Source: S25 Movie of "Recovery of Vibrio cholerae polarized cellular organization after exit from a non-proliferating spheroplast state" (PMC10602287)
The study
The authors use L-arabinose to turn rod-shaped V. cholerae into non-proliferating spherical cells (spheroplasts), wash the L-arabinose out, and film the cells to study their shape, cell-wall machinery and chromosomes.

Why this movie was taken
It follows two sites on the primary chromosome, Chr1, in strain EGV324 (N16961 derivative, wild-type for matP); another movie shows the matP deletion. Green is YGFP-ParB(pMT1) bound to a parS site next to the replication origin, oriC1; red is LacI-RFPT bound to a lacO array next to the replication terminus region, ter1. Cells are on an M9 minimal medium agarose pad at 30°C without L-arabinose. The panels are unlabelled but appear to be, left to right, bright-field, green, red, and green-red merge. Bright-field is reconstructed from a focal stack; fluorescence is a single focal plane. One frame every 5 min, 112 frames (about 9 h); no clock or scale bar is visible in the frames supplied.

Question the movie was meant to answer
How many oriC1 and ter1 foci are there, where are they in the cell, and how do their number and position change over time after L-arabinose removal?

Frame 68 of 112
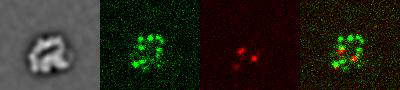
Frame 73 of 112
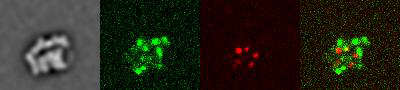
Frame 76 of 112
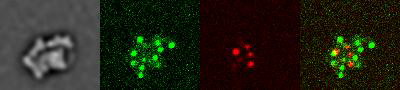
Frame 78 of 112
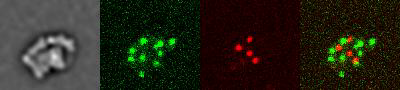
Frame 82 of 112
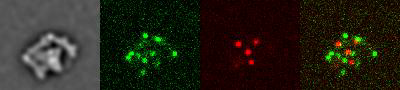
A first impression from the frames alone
A ter1 pair sits at an envelope notch or kink long before that site parts. Seen: the arch's ter1 pair lies just inside the outer-wall notch from about 330 min, and the arch parts there at 375-385 min. Later the outer rod's ter1 focus or pair lies near its bend (frames 86-89 and 102). The bend sharpens by frame 99, and the rod appears to break there by frames 105-108. Known: in rods, MatP keeps sister ter1 loci at mid-cell until late division. Inference: in a cell with no regular geometry, the terminus may mark or stabilise the future division site about 50-100 min ahead, and the kink may be an early sign of it. Alternatively, the kink forms first and traps the locus. The order in time could separate these.

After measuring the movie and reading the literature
Chromosome end often sits at future split sites
In one recovering cholera cell, a spot marking the end zone of the main chromosome lay near two of three places where curved arms later split, usually before the narrowing or sharp bend was visible, which fits ordinary cell division and gives no evidence that the spot chooses the place.

The test that the idea needs most, ter1 and FtsZ together in many cells with and without MatP, cannot be run on these movies. What can be done is to count narrowings in this one cell. Seven lasting dips were traced along the arch and outer rod. Of three that separated, two had ter1 close by (4/7 and 14/18 frames) and one did not (1/5 frames). Of four that had not parted in the traced window, none had ter1 close for long (2/16, 0/15, 3/27, 1/15). This leans towards an association, but three events in one cell are too few to go further.

In the arch, the parting site narrows from frame 73 and breaks at 76-77. One ter1 focus sits mid-arch from about frame 67, some 30 minutes before the narrowing, and two foci flank the break at 78. The reader's 'pair at the notch' is inexact: the two foci are about 1 um apart and only one is at the site. Another notch, at the arch's left end, had ter1 close by at frames 62-67 and was still joined at 79, which counts against a simple predictive rule.

In the outer rod a gentle bend of 21-25 degrees is there before ter1 arrives from the new pole at frames 83-84. The bend exceeds 45 degrees only from frame 93, and the corner parts at 106-107. So neither simple order, terminus first or kink first, holds throughout.

The simplest account is normal division in curved cells. In V. cholerae rods the Chr1 terminus stays near mid-cell until constriction, and stays near even without MatP; constriction fills only the last tenth of the cycle. The terminus arriving ahead of the Z-ring, as a landmark, was measured in E. coli. Mechanical sharpening of the kink is inferred here, not seen.

In the matP deletion movie a ter1 focus also lies near a mid-filament bend that becomes a tip and seems to separate. That is one cell, one bend and an approximate position, but it is one of the reader's own refuting conditions for a MatP-based mechanism.

The source paper discusses terminus cohesion, not kinks or split sites, and its figure ends before these events. What remains new is the setting alone. Scoring every notch in many cells with labelled FtsZ would settle it.

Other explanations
1. Terminus through MatP marks or stabilises the site (about 8%). For: precedes narrowing at 1 mid-arch site, and ter1-poor dips did not part (0 of 4). Against: 1 of 3 separations without ter1; a notch with ter1 at f62-67 not parted by f79; in S26 without MatP a ter1 focus lies at 0.52-0.66 of the filament in most of f45-55, near a bend at 0.42-0.55, foci flank it at f56-57, and it becomes a tip at f58-60 that looks like a separation. In S26 the bend finder switched to another bend at f55 and f57, and the separation itself is judged by eye.
2. Kink first, trapping ter1 (about 5%). For: gentle bend precedes ter1 in the outer rod. Against: mid-arch ter1 precedes its dip; four standing dips held no lasting ter1.
3. Chance or projection (about 7%). For: three separations, many foci, overlapping arms, one fluorescence plane. Against: 14/18 frames at the bend dip against a chance of 0.26, though frames are not independent.

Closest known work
PMC4177673 (opened, passages), the nearest: V. cholerae rods; MatP holds Chr1 termini together until constriction begins, and without MatP termini still stay close to mid-cell. Same organism, same chromosome region; differs in regular rods.
PMC4125044 (opened): E. coli lacking Min and SlmA; Ter moves from pole to centre, precedes the Z-ring by 0.12 of a doubling, and is proposed as a landmark through MatP-ZapB-ZapA. The idea is already stated and tested there with a labelled ring.
PMC5353653 (opened, passages): V. cholerae Z-ring at 40-50% of the cycle, constriction in the last 10%.
PMC7188993 (search result only): Caulobacter Z-ring and terminus coupling.
What is left as new: only the setting, bent arms of a recovering spheroplast. Searches found no closer case.

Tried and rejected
Backtracking of the mid-arch dip before f72 failed. Registration peak too flat for a correction. A census of dips was limited to the arch and outer rod, where a midline can be traced; the left arms and centre overlap, and their later separations (viewed) were not scored. S26 bend position is approximate because of the thick bright filament. S19 and S20 viewed but carry no ter1 label.

